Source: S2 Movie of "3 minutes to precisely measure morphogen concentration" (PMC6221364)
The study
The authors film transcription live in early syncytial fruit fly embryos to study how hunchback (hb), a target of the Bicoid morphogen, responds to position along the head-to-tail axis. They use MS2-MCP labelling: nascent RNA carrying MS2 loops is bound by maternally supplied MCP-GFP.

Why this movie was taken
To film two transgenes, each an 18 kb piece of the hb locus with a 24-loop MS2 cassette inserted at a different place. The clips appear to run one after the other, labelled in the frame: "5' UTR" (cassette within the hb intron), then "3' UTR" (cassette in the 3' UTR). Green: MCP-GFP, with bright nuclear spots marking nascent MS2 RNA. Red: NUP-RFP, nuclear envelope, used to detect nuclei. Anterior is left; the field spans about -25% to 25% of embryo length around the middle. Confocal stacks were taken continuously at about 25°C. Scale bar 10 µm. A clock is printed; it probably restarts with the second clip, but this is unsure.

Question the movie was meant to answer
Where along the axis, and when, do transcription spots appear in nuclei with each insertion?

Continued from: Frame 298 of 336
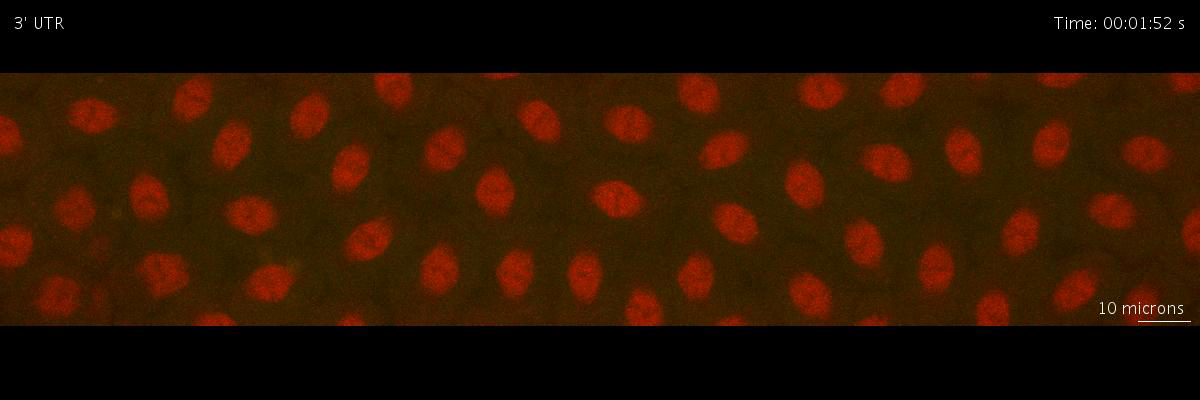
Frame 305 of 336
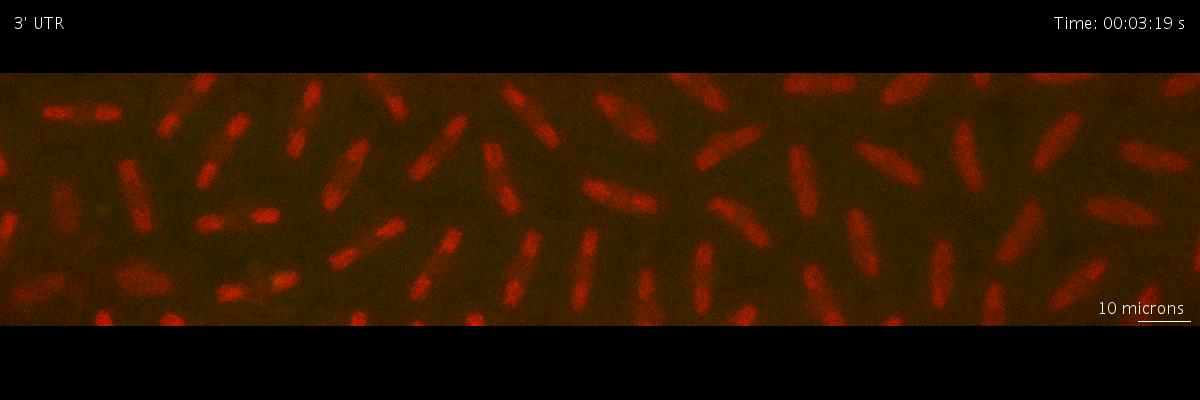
The nuclei hold at metaphase, then enter anaphase in a wave from anterior to posterior. Their NUP-RFP regions stay lemon-shaped with little change until 2:29, probably while the last chromosomes attach. Most anterior spindles are stretching by 2:54, and by 3:19 many have grown from about 9 to 15 µm, with NUP-RFP concentrating in a compact mass at each end. This probably reflects nucleoporins reassembling on sister chromosomes as Cdk1 activity falls. Posterior spindles have only elongated, so they trail in the same order in which their envelopes broke down, supporting a mitotic wave.

The angular anterior nucleus is still a broad, fading region at 3:19 while its neighbours have split, and two dim nuclei farther anterior also lack clear sister masses. Delayed or failed division is now more likely, though tilted or sinking spindles remain possible.

No hb spots are visible. A diffuse haze over one anterior daughter was already beside that nucleus at metaphase, so it is unlikely to be nascent RNA.

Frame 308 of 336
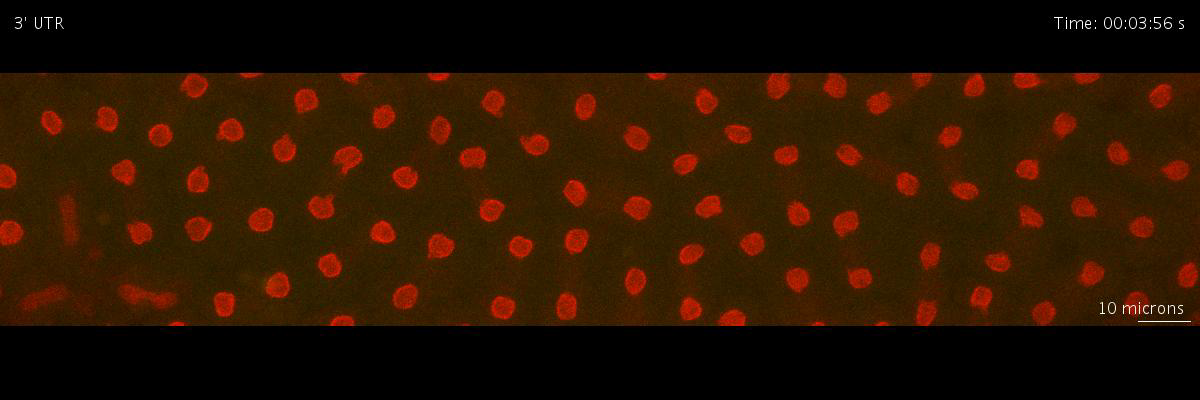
The nuclei finish separating their sisters and rebuild envelopes, again from anterior to posterior, so the mitotic wave persists through exit. Most anterior sisters form compact NUP-RFP masses by 3:31 and rims by 3:43–3:56. Posterior spindles show paired masses only at 3:31 and separate sisters at 3:43, with rims still incomplete at 3:56, a lag of roughly 12–25 seconds. Falling Cdk1 activity probably lets nucleoporins reassemble quickly on each chromosome set. Daughters are about 4.5–5 µm wide; several keep a short tail pointing toward their sister, perhaps trailing chromosome arms or envelope.

The angular anterior nucleus and its two dim neighbours instead narrow into faint bars about 10 µm long, without splitting. Failed segregation, perhaps with chromatin bridges, now looks more likely than mere delay. In other fly embryos such nuclei often sink inward, but that is not seen here.

No hb spots have returned, as expected so soon after mitosis.

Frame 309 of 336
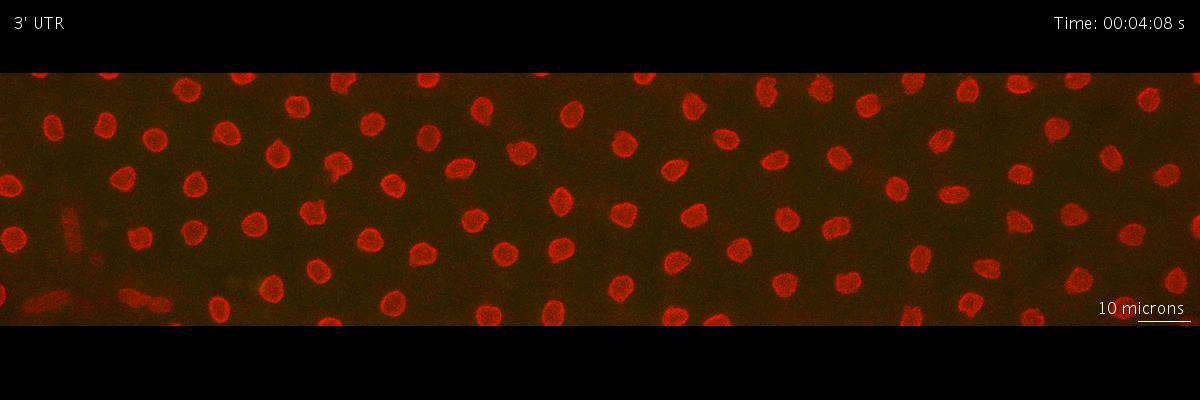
The daughter nuclei close their envelopes across most of the field, and hb restarts from silence everywhere. In only 12 seconds NUP-RFP becomes a clearer rim around a slightly dimmer interior. Anterior and middle rims now look complete, whereas the posterior ones, though sharper than before, still trail by roughly 12 seconds, so the mitotic wave persists into envelope closure. This fits pores settling into a closing envelope as chromatin decondenses. Nuclei remain about 5 µm wide, and many tails toward sisters shorten, although a few persist. No MCP-GFP spot is visible; import, initiation and the long run to the 3' loops must probably come first.

Middle nuclei move about 2–2.5 µm anteriorly and posterior ones almost 2 µm, while the most anterior barely shift along the axis. This begins to reverse the metaphase drift, so the shared cytoplasm is probably flowing back, perhaps by elastic recoil or cortical contraction following the mitotic wave; uneven movement argues against stage drift.

The three faint anterior bars remain undivided and slightly lobed, further supporting failed segregation.

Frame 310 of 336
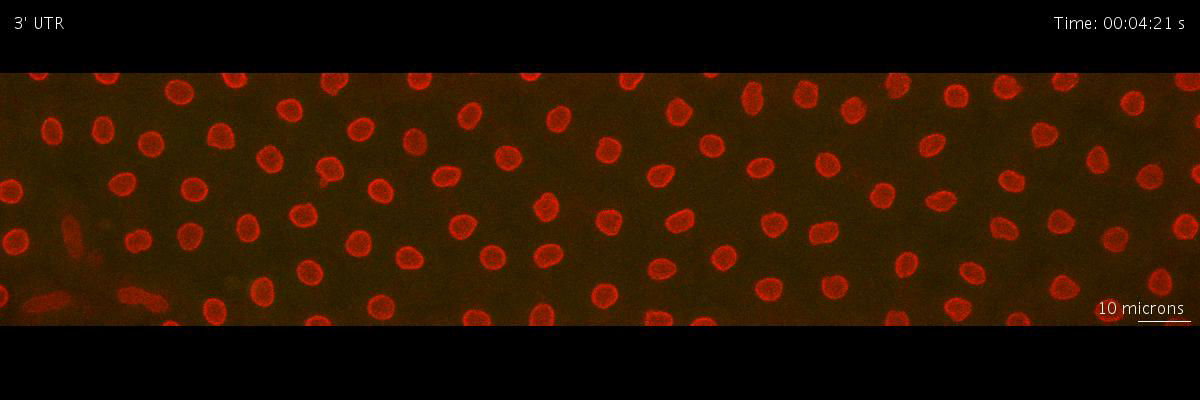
The daughter nuclei smooth and round up as their envelopes settle, while the shared cytoplasm carries them anteriorly. NUP-RFP rims are more continuous, and many pointed ends that faced sisters have retracted, probably as chromosome arms are drawn in and lamina and import begin to tension the envelope. A few nuclei stay pear-shaped or keep a tail, and most remain about 5 µm wide, so swelling has barely begun.

Middle and posterior nuclei move about 2.5–3 µm in 13 seconds, against almost none at the anterior edge. The flow is thus faster than in the last interval, now includes the posterior fully, and slightly compresses the anterior half. In other fly embryos, nuclei show similar back-and-forth movements after mitosis, attributed to spindle forces and cortical elasticity or actomyosin contraction; this clip cannot separate these.

The three faint anterior bars stay undivided. No hb spot is visible anywhere, as expected so soon after envelope closure.

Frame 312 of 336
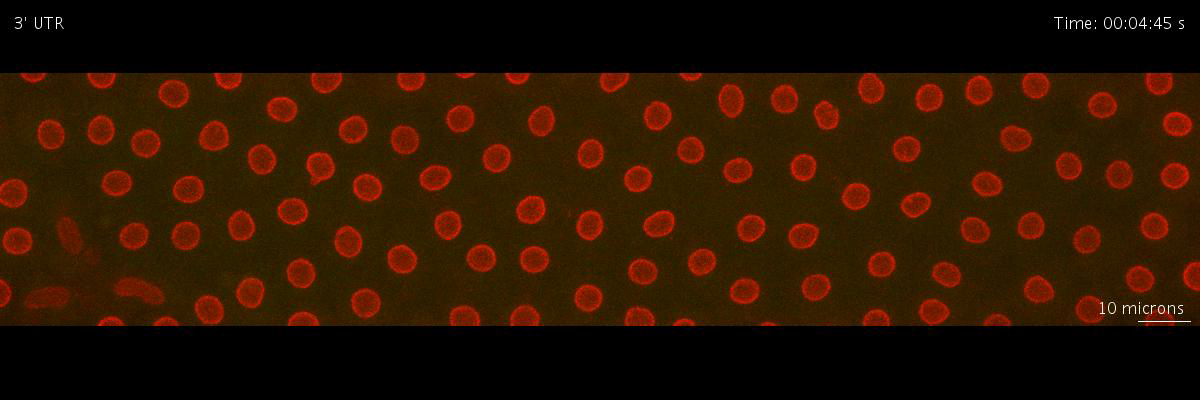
The daughter nuclei begin to swell as interphase proper starts, while the cortex keeps carrying them anteriorly. Posterior nuclei widen from about 4.7 to 5.2 µm in 24 seconds, and most nuclei across the field become round with smooth NUP-RFP rims around dimmer interiors. This fits newly assembled pores importing protein, probably including Bicoid, as chromatin decondenses. One anterior nucleus still keeps its pointed tail.

The nuclei move as a graded sheet: almost still at the anterior edge, about 3 µm at the middle and 5–6 µm at the posterior, slowing slightly in the second half. The total now exceeds the metaphase drift, so simple elastic recoil explains it less well, and active cortical contraction or cytoplasmic flow is likelier. The sheet is compressed only slightly.

The three anterior bars remain undivided, dim and not rounded, again favouring failed segregation. No hb locus shows an MCP-GFP spot less than a minute after the envelopes formed.

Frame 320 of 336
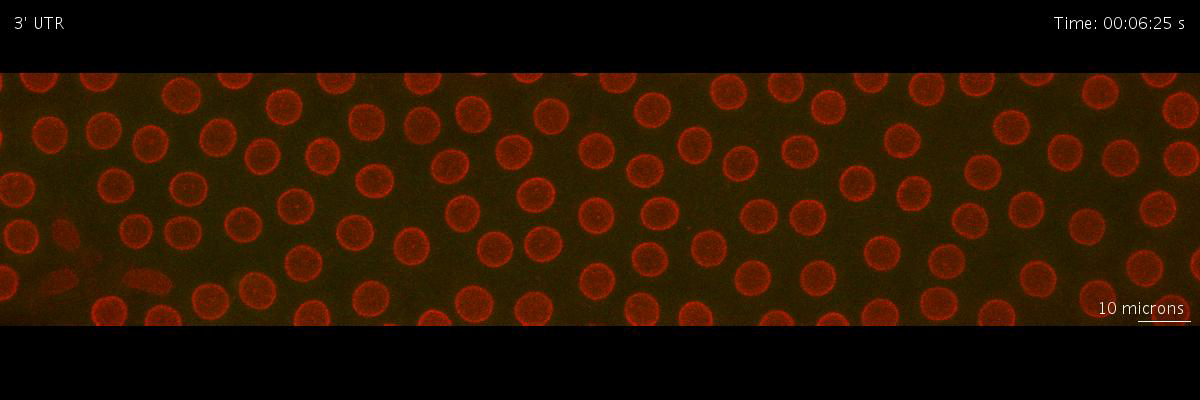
The daughter nuclei are in their fast growth phase, probably importing the proteins needed to transcribe and replicate, while hb stays silent. Across the field they swell from about 5 to 7 µm, roughly doubling in volume, and the last pointed nuclei round up. The NUP-RFP rim becomes thinner and dimmer, as expected if the envelope grows faster than it gains labelled pores.

The anteriorward drift ends at about 5:23–5:35. Far-posterior nuclei cover about 3 µm more, then return about as far by 6:25, also shifting sideways, while the most anterior barely move. This reversal suggests a cortical oscillation around a rest position, so elastic recoil deserves more weight than I gave it.

The three anterior bars stay undivided and rimless and fail to swell, so functional envelopes probably never formed.

No MCP-GFP spot is visible about 2.5 minutes after envelope closure. In the first embryo's cycle 12, spots took about three minutes, so this does not yet show a delay at the 3' cassette.

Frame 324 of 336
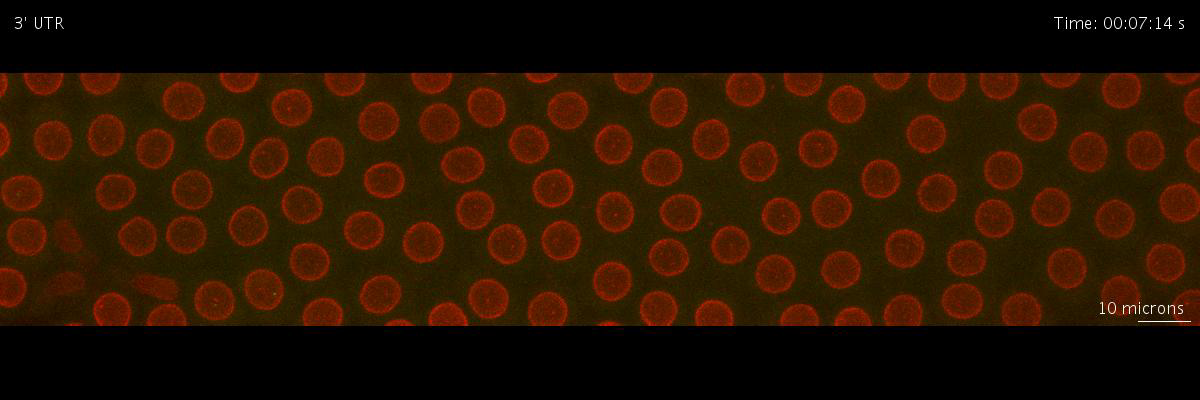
The nuclei keep growing, but more slowly, and the first hb loci are only just becoming visible. They widen from about 7 to 7.5 µm in 49 seconds, consistent with continued import, probably including Bicoid, slowing after the initial surge. At 7:14 one anterior nucleus holds a clear MCP-GFP speck and a few other anterior nuclei hold fainter candidates, so a first polymerase or two may have reached the 3' loops. Many nuclei also contain a small NUP-RFP dot near their centre without matching MCP-GFP, which is not a transcription site. It is now about 3.7 minutes since the sisters separated. In the first embryo's cycle 12 hb was just as quiet at this age, so the near-silence does not by itself reveal an elongation delay.

The posteriorward return now involves most of the sheet: nuclei move about 2–3.5 µm in the middle and 4–5 µm farther back, while the anterior edge barely shifts. The nuclei thus spread apart again along the axis, strengthening the case for elastic recoil of the cortex or returning cytoplasmic flow after mitosis.

The three anterior bars remain undivided and rimless, which still favours failed segregation.

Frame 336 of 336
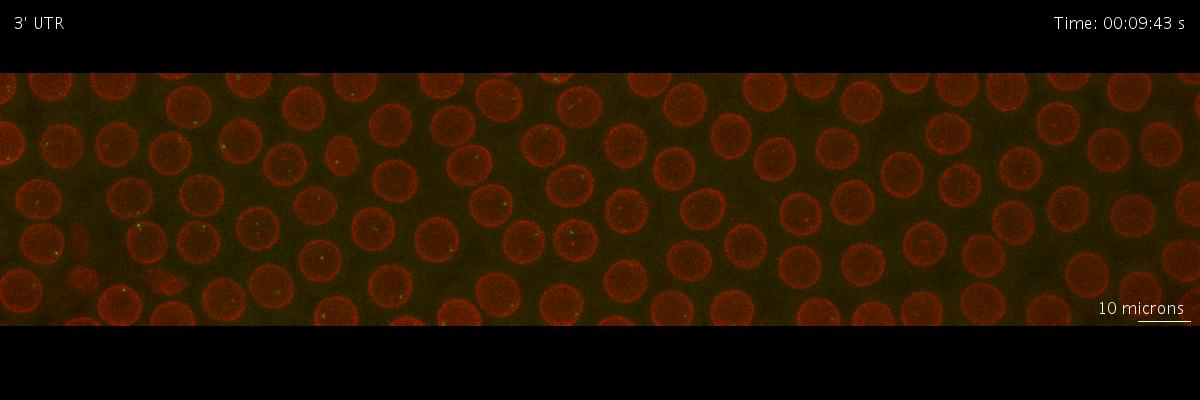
The nuclei now switch hb on in the anterior half, so polymerases have completed the run to the 3' loops. A dozen anterior and middle loci show clear MCP-GFP spots by about 7:52, half the final number by 8:10, and by 9:05–9:43 about three quarters of anterior and middle nuclei are lit, with some neighbours still dark. Spots are about half as bright as with the intron cassette, as expected when RNAs carry loops only near the end of their synthesis.

Activity stops about 2% of embryo length behind the midpoint. About five posterior nuclei show weak spots, most for only 30–60 seconds between 8:03 and 9:18, and few remain by 9:43. The first embryo at the same age had more than twice as many active posterior nuclei, so firing where Bicoid is scarce is rarer with this cassette but not absent; weaker signal could hide some.

Measured from sister separation, first spots take about four minutes and half-activation about 4.7, the same as in the first embryo's cycle 12, so no elongation delay is seen. This embryo passes through mitosis faster, about 3.2 against 4.3 minutes from rim loss to separation, so a delay near one minute could be masked. The clip ends before the border can settle.

Nuclei swell to about 8.5 µm as import continues. The faint anterior bars shrink and fade without forming rims, perhaps sinking inward.

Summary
Nuclei in the syncytial fly embryo share one cytoplasm and must read maternal Bicoid again after every mitosis, which silences hb. The first embryo (5' cassette) passes through probable cycles 10 to 14. Its envelopes break down near 1:15, 12:45, 27:00 and 47:45, often anterior first, and NUP-RFP rims return within minutes as envelopes reseal. MCP-GFP spots are visible until about 3:00, then from about 9:45 to 14:15, 21:10 to 28:10 and 35:25 to 48:45. In each cycle firing restarts about four minutes after sisters separate, so the lag does not shorten; what changes is where loci stay on. The active domain goes from most nuclei along the whole field in cycle 11 to a steady border about 6% of embryo length behind the middle in cycles 12 and 13. No locus has restarted by 56:02, which is still within the normal lag of cycle 14.

The second embryo (3' cassette) is filmed for under ten minutes. Its nuclei divide in an anterior-to-posterior wave, close their envelopes at about 3:56–4:15, swell, probably through import, and fire hb in many anterior nuclei by about 8:10.

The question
The movie answers this partly. With the 5' cassette, spots in probable cycle 11 appear late and along the whole axis, only dimmer posteriorly (frames 63–85). In cycle 12 they fill the anterior and middle and briefly 10–12 of 29 posterior nuclei, which fall silent before mitosis (frames 113–145). In cycle 13 brief posterior firing ends by 39:28, and the border just behind the middle then holds almost until division (frames 177–237).

With the 3' cassette, weak specks precede mitosis (frames 289–293). Spots then appear about four minutes after sisters separate in anterior and middle nuclei, with about five weak, mostly brief posterior ones (frames 324–336). The expected elongation delay is therefore not seen, although this embryo's faster mitosis could hide about a minute. Spots are dimmer and posterior firing rarer than with the 5' cassette. One embryo each, unequal sensitivity and a clip ending in probable cycle 12 prevent a firm comparison.

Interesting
1. Posterior loci fire until mitosis in cycle 11, but only for two to three minutes in cycle 12 and about two in cycle 13. The border may sharpen by ending firing that Bicoid supports poorly, as a uniform activator weakens or repressors arrive. I am sure of the loss, unsure of the cause. In the same study's movie of a reporter named for its lack of Zelda input (hb-MS2ΔZelda), almost no posterior nuclei fire in comparable cycles, which makes Zelda acting near the promoter a good candidate. Altering Bicoid dose, removing posterior repressors, or mutating Zelda sites in this cassette would test this.

2. In the second embryo, the nuclear sheet drifts 6–7 µm posteriorly after mitotic entry, 11–14 µm anteriorly after separation, then most of the way back, while the anterior edge barely moves. The first embryo shows smaller movements of this kind. A collective "breathing" of nuclei after each mitotic step is known from other fly embryos [PMC3813724]. Elastic cortical recoil or cytoplasmic flow is likely. I am confident of the movement, less so of the mechanism. Tracking yolk and myosin, or inhibiting actomyosin, would separate these.

3. Three anterior nuclei in that embryo, one angular at metaphase, become undivided bars and fade without rims. Failed segregation followed by removal inward is moderately likely, but sinking is not seen. Histone and centrosome markers with deeper stacks would show it.

